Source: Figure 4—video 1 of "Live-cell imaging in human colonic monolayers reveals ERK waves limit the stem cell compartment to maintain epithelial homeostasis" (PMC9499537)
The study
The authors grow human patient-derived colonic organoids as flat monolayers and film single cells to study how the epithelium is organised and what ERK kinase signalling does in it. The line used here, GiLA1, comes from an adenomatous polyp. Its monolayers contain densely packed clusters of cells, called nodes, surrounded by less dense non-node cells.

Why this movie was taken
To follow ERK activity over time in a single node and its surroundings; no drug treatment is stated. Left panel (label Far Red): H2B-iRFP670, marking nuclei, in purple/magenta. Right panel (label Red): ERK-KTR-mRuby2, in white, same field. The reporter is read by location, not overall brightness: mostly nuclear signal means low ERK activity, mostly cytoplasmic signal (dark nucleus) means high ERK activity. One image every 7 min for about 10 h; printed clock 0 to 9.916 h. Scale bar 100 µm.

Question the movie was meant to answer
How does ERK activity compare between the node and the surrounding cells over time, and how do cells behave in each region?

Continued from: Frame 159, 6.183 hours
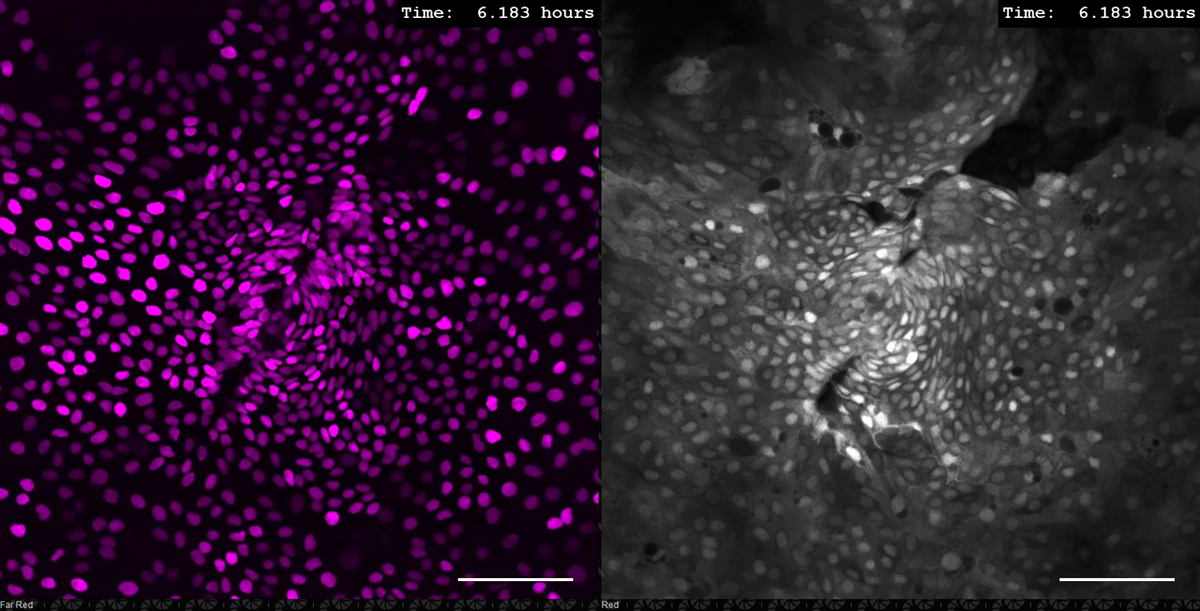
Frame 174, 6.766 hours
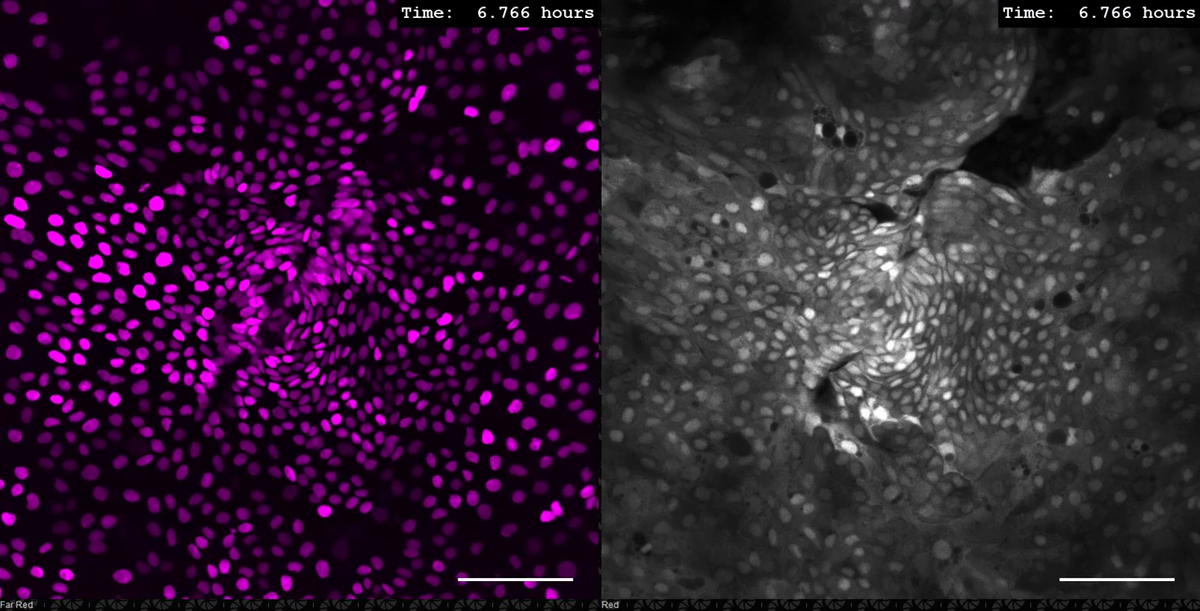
Individual left-surround cells keep pulsing while most of their neighbours stay quiet. The strongly expressing cell at the far left regains a KTR-bright nucleus by 6.4–6.5 hours, loses it again by 6.77 and draws out, about 40 minutes after its previous pulse. Most other left-surround nuclei remain at least moderately KTR-bright, and the upper-left surround, raised since about 4.5 hours, becomes more nuclear by 6.5. Cells therefore differ in firing, probably because feedback recovery or input differs between them.

The node's curved centre keeps many KTR-bright nuclei, and its right flank becomes more nuclear. The upper-left flank also stays mostly nuclear, so it does not follow the pulses beside it.

Two surround cells enter mitosis. On the right, a nucleus condenses by 6.4–6.5 hours and holds a plate at 6.65–6.77; in the upper-left surround another has condensed into a bar by 6.77.

Far-left nuclei still slide about 10 µm, and those nearer the node about 5 µm. The lower slit narrows, reversing its stretching and indicating fluctuating tension.

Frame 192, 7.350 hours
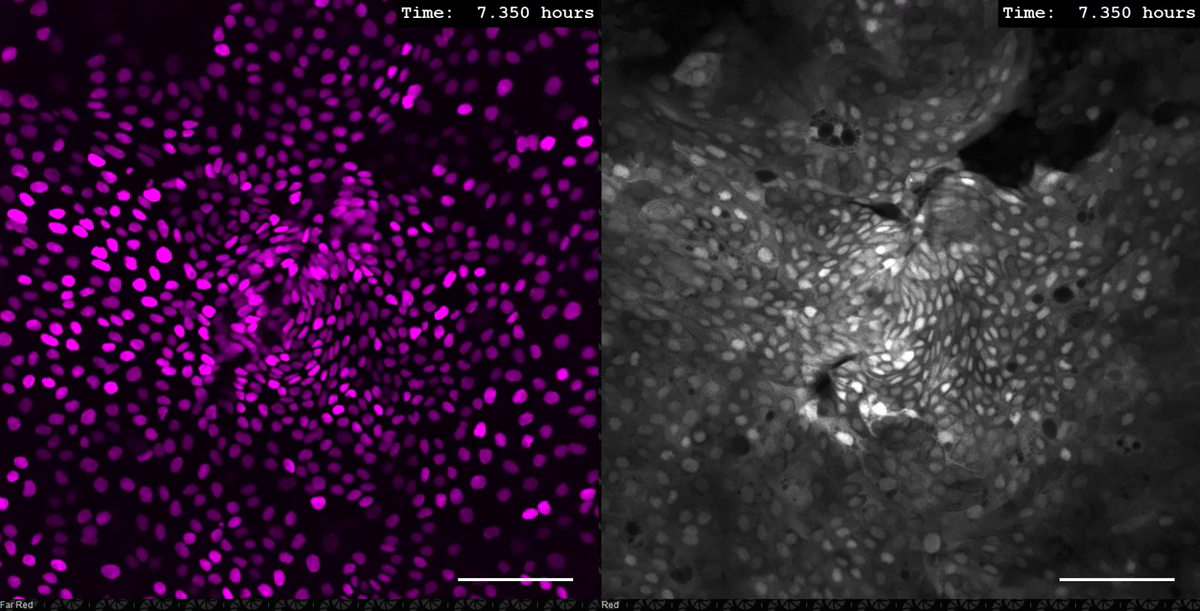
Two surround cells divide while ERK rises in the right and lower spread regions. On the right, the metaphase plate splits by 6.88 hours; in the upper-left surround, another plate splits at about 7.12 and the daughters move apart by 7.23. Division thus continues in cells far from the node's core.

The strongly expressing left-surround cell stays flat only until about 6.9 hours, then holds a bright nucleus from 7.0 to 7.35, a high state of about 20 minutes like its earlier pulses. Most of its neighbours keep KTR-bright nuclei. Toward the lower right, more nuclei become flat or dark from about 7.1 hours, and below the node many become less distinct, so spread regions are not in phase with one another.

The node's curved centre and most of its right flank keep KTR-bright nuclei. That persistence supports steadier, lower ERK there, probably because crowding or local signals limit activation.

Left-surround nuclei slide roughly 8–14 µm, mainly along the flank, while the core stays almost fixed. The large gap shortens at its far end but deepens nearer the node, consistent with uneven pull rather than steady closure.

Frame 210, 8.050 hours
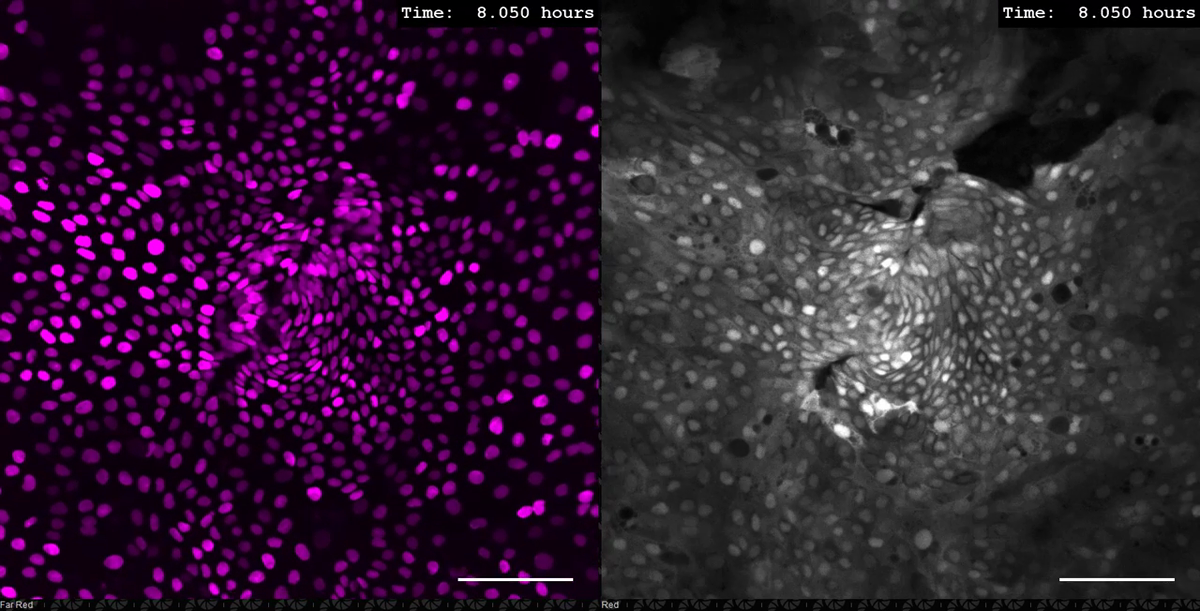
The strongly expressing left-surround cell fires twice, while an ERK rise spreads over more of the right surround. The left cell loses nuclear KTR at 7.47–7.58 hours, has a bright nucleus again by 7.7–7.8, and is losing it once more at 8.05, about 35 minutes after the previous low. Most left-surround nuclei stay discrete and KTR-bright, most clearly near 7.9, so the pulses are now largely confined to individual cells. One neighbour with a large, round nucleus keeps a bright KTR signal, as it has since the start, so input or feedback recovery probably differs between adjacent cells.

Right-surround cells flatten or darken in the nucleus at about 7.5–7.7 hours, then recover, while nuclei below the node become easier to resolve, suggesting falling ERK. Spread regions thus remain out of phase. The node's curved centre and most of its right flank stay KTR-bright throughout.

A cell above the node forms a plate by 7.8–7.9 hours and divides by 8.05. In the upper-left surround a nucleus turns mottled from 7.7–7.8 and condenses, entering mitosis. Left-surround nuclei move roughly 5–10 µm outward and along the flank, whereas the core stays nearly fixed.

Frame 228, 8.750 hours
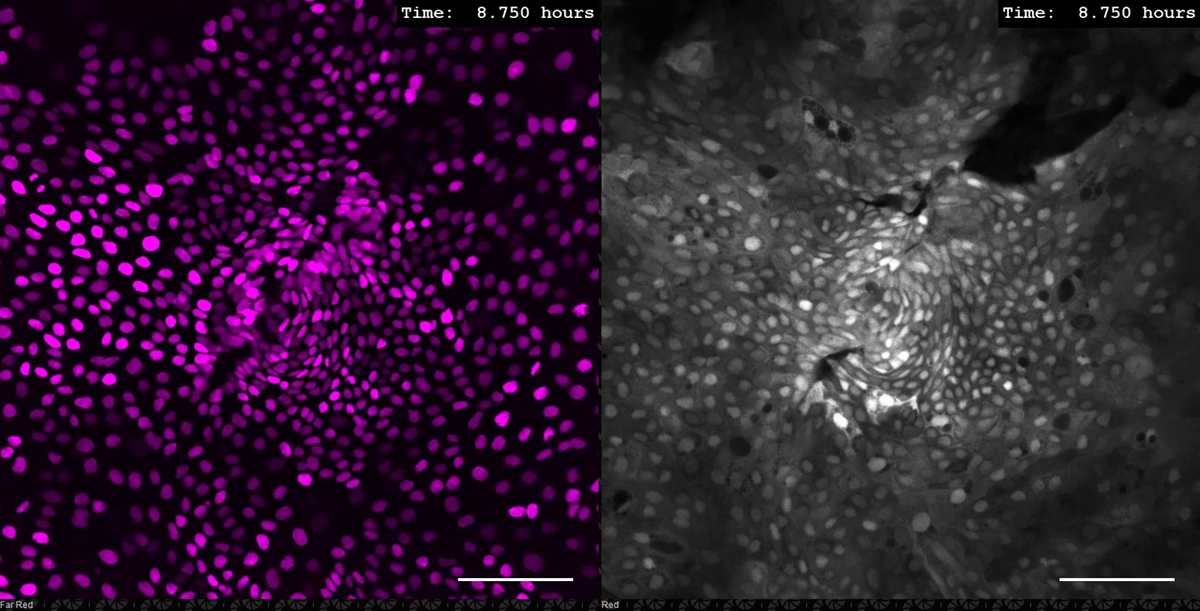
A cell divides in the upper-left surround while its strongly expressing neighbour completes one ERK pulse and begins another. The mottled upper-left nucleus forms a bar by about 8.2 hours and its chromosomes separate at 8.75. Beside it, the strongly expressing cell, flat at 8.05, regains a bright nucleus by 8.4–8.5, then loses it again by 8.63–8.75. Most other left-surround nuclei stay KTR-bright, with a few far-left cells flat, so the response is not shared by the whole region. The large, round nucleus stays KTR-bright, suggesting that this cell gets little input or is refractory. To the right of the node, more spread cells look flat by 8.75, possibly with rising ERK, whereas many cells below it keep nuclear KTR. A right-surround nucleus condenses into a bar from about 8.4 hours.

The node's curved centre keeps many KTR-bright nuclei, and those on its lower right flank become easier to resolve, suggesting that residual ERK activity falls there.

Left-surround nuclei shift only about 4–7 µm, so pulsing does not always come with movement. The large gap narrows and elongates away from the node, consistent with uneven pulling.

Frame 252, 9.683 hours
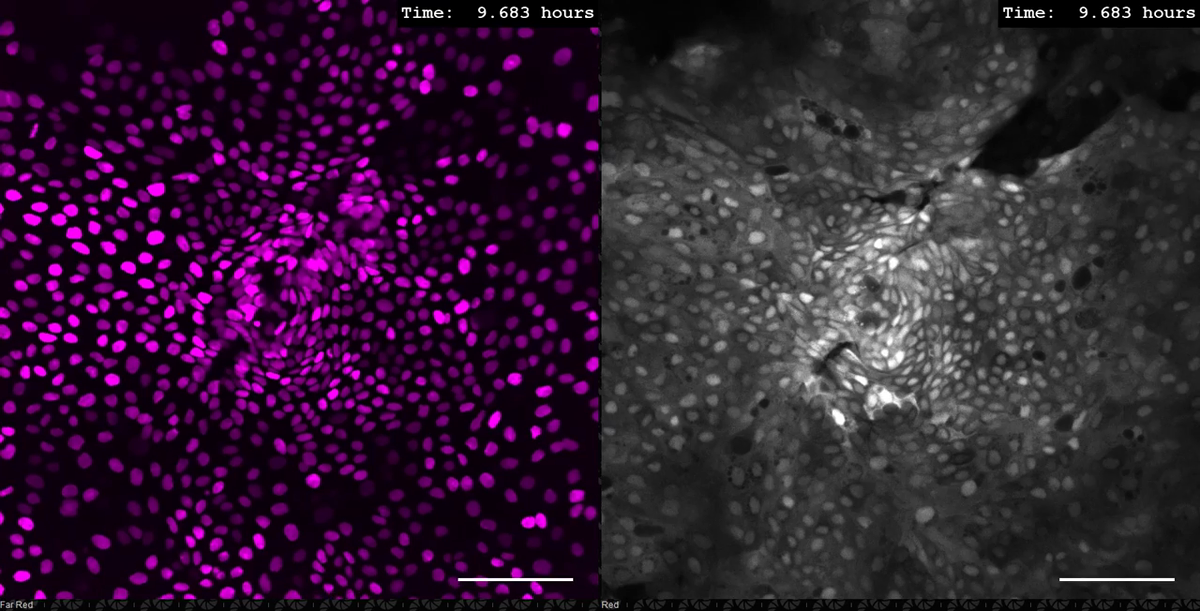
Cells in the right surround are proliferating while ERK activity stays low in most of the left surround. Two right-surround cells divide: one already has its chromosomes condensed into a bar, which splits by 8.87 hours, while a mottled neighbour forms a plate by then and has separated by 9.22. In the far upper-left surround, a nucleus turns mottled at about 9.0 hours and aligns its chromosomes in a plate by 9.2, which it still holds at 9.68.

The strongly expressing left-surround cell is flat until about 9.0 hours, nuclear from 9.1 to 9.35, and then dips only partly near 9.57, its weakest pulse so far. Most of its neighbours keep KTR-bright nuclei. Below the node, many spread cells also gain nuclear KTR, apart from a small group directly beneath it with darker nuclei. Right-surround cells remain mixed.

The node's curved centre stays KTR-bright and its upper-left rim becomes more nuclear, but some narrow cells on the right flank look darker. Low ERK therefore remains the node's tendency, with local exceptions, probably because activating input is weaker or more strongly damped there. From about 9.45 hours a small, compact H2B body appears in the core.

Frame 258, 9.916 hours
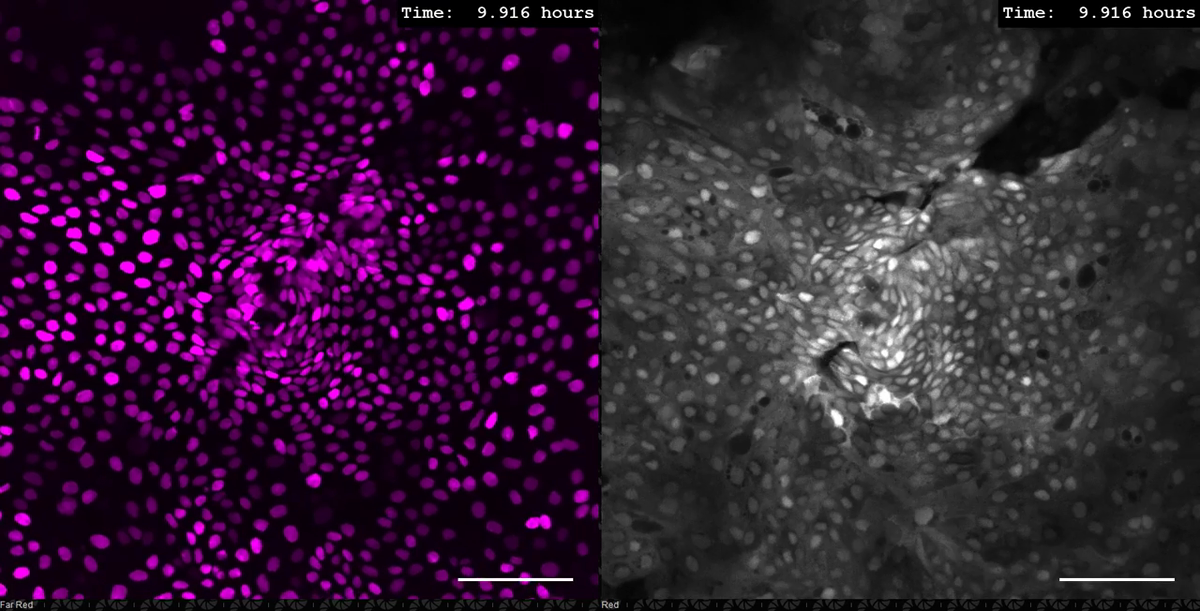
ERK stays low across most of the field as the movie ends, and no new shared pulse begins. In the left surround, the strongly expressing cell regains a bright nucleus by 9.8 hours after its partial dip and keeps it at 9.92, and most neighbours are discrete and KTR-bright. The node's curved centre and much of its right flank remain nuclear, though contrast on the right flank is somewhat lower than an hour earlier. Across the movie, then, the node keeps steadier low ERK, while the left surround has gone from broad, shared activity to mostly low ERK with pulses in individual cells. The right surround, where cells fire singly, still holds scattered flat or dark nuclei. What restrains ERK in the node is not shown.

The far-left cell holds its chromosomes in a narrow plate throughout, so it has been in metaphase-like alignment for about 0.7 hours without separating them. In the node's core, the small, compact H2B body elongates and seems to break into pieces beside a darkening patch of cytoplasm, more likely nuclear fragmentation in a dying cell than division, given its size. Most nuclei move only a few micrometres.

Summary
This adenoma-derived epithelium keeps ERK low in a crowded node while ERK pulses in the thinner sheet around it. At 0 h, about 5% of nuclei in the node's core are level with or darker than their cytoplasm, against roughly a third to a half in the left, upper-left and right surround. A belt of activity first spreads outward above the node and to its lower right (0.2–0.5 h). The left and upper-left surround then fire together near 1.75 h and more weakly near 2.9 h; the upper left is broadly raised again from about 4.5 to 6.3 h. Afterwards the left surround becomes mostly KTR-bright, and pulses there occur mainly in single cells. One strongly expressing cell pulses about every 45 minutes throughout, suggesting repeated feedback shutoff. Right-surround cells fire individually and out of phase, with a larger rise near 7.1–7.7 h. Left-surround nuclei shift about 5–16 µm per interval while the core moves only a few. At least fourteen divisions occur between 1.17 and 9.22 h, two of them in the node's right flank or at its right edge and none clear in its core.

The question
Node cells have lower, steadier ERK than their surroundings throughout. The difference is largest in the first two hours, when much of the surround is active together, and narrows on the left as that side quietens. Core cells pulse about 0.02 times per hour, left-surround cells about 0.2, upper-left cells about 0.3, and right-surround cells about 0.4–0.5. The periods 0–0.7 h and 1.5–2.2 h show shared activity best; later frames show single-cell pulses. Surround cells also move and stretch more. The movie answers the comparison for one node. Overlapping core cells and thin cytoplasm make ratios there less exact, and nothing in it shows what causes the difference.

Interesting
1. Strongly expressing left-surround cells often stretch as ERK rises and shorten as it falls, though some pulses come with little movement. ERK may drive spreading, or stretch may activate ERK. I am moderately confident of the association, not its direction. Test: track cell outline and KTR ratio together, then inhibit MEK or myosin, or activate ERK with light.

2. Neighbours pulse together early but singly later, while one cell with a large, round nucleus stays KTR-bright for the whole movie. Shed EGFR ligand could couple cells, as in mouse intestinal organoids [PMC5988836], with differing receptor levels or feedback setting who responds. I am fairly confident of the pattern, but not of the mechanism. Test: map pulse timing, block ADAM17 or EGFR, and stain the tracked cells for receptors.

3. A small H2B body in the quiet core appears near 9.45 h and seems to fragment by 9.9 h. Low ERK may reduce survival there, or crowding may eliminate cells. Dying cells can also start ERK waves in other epithelia [PMC11308913], but the movie ends before any response could be judged. Confidence is low, from one ambiguous event. Test: add a caspase reporter, image in depth and compare death rates and ERK responses between regions.

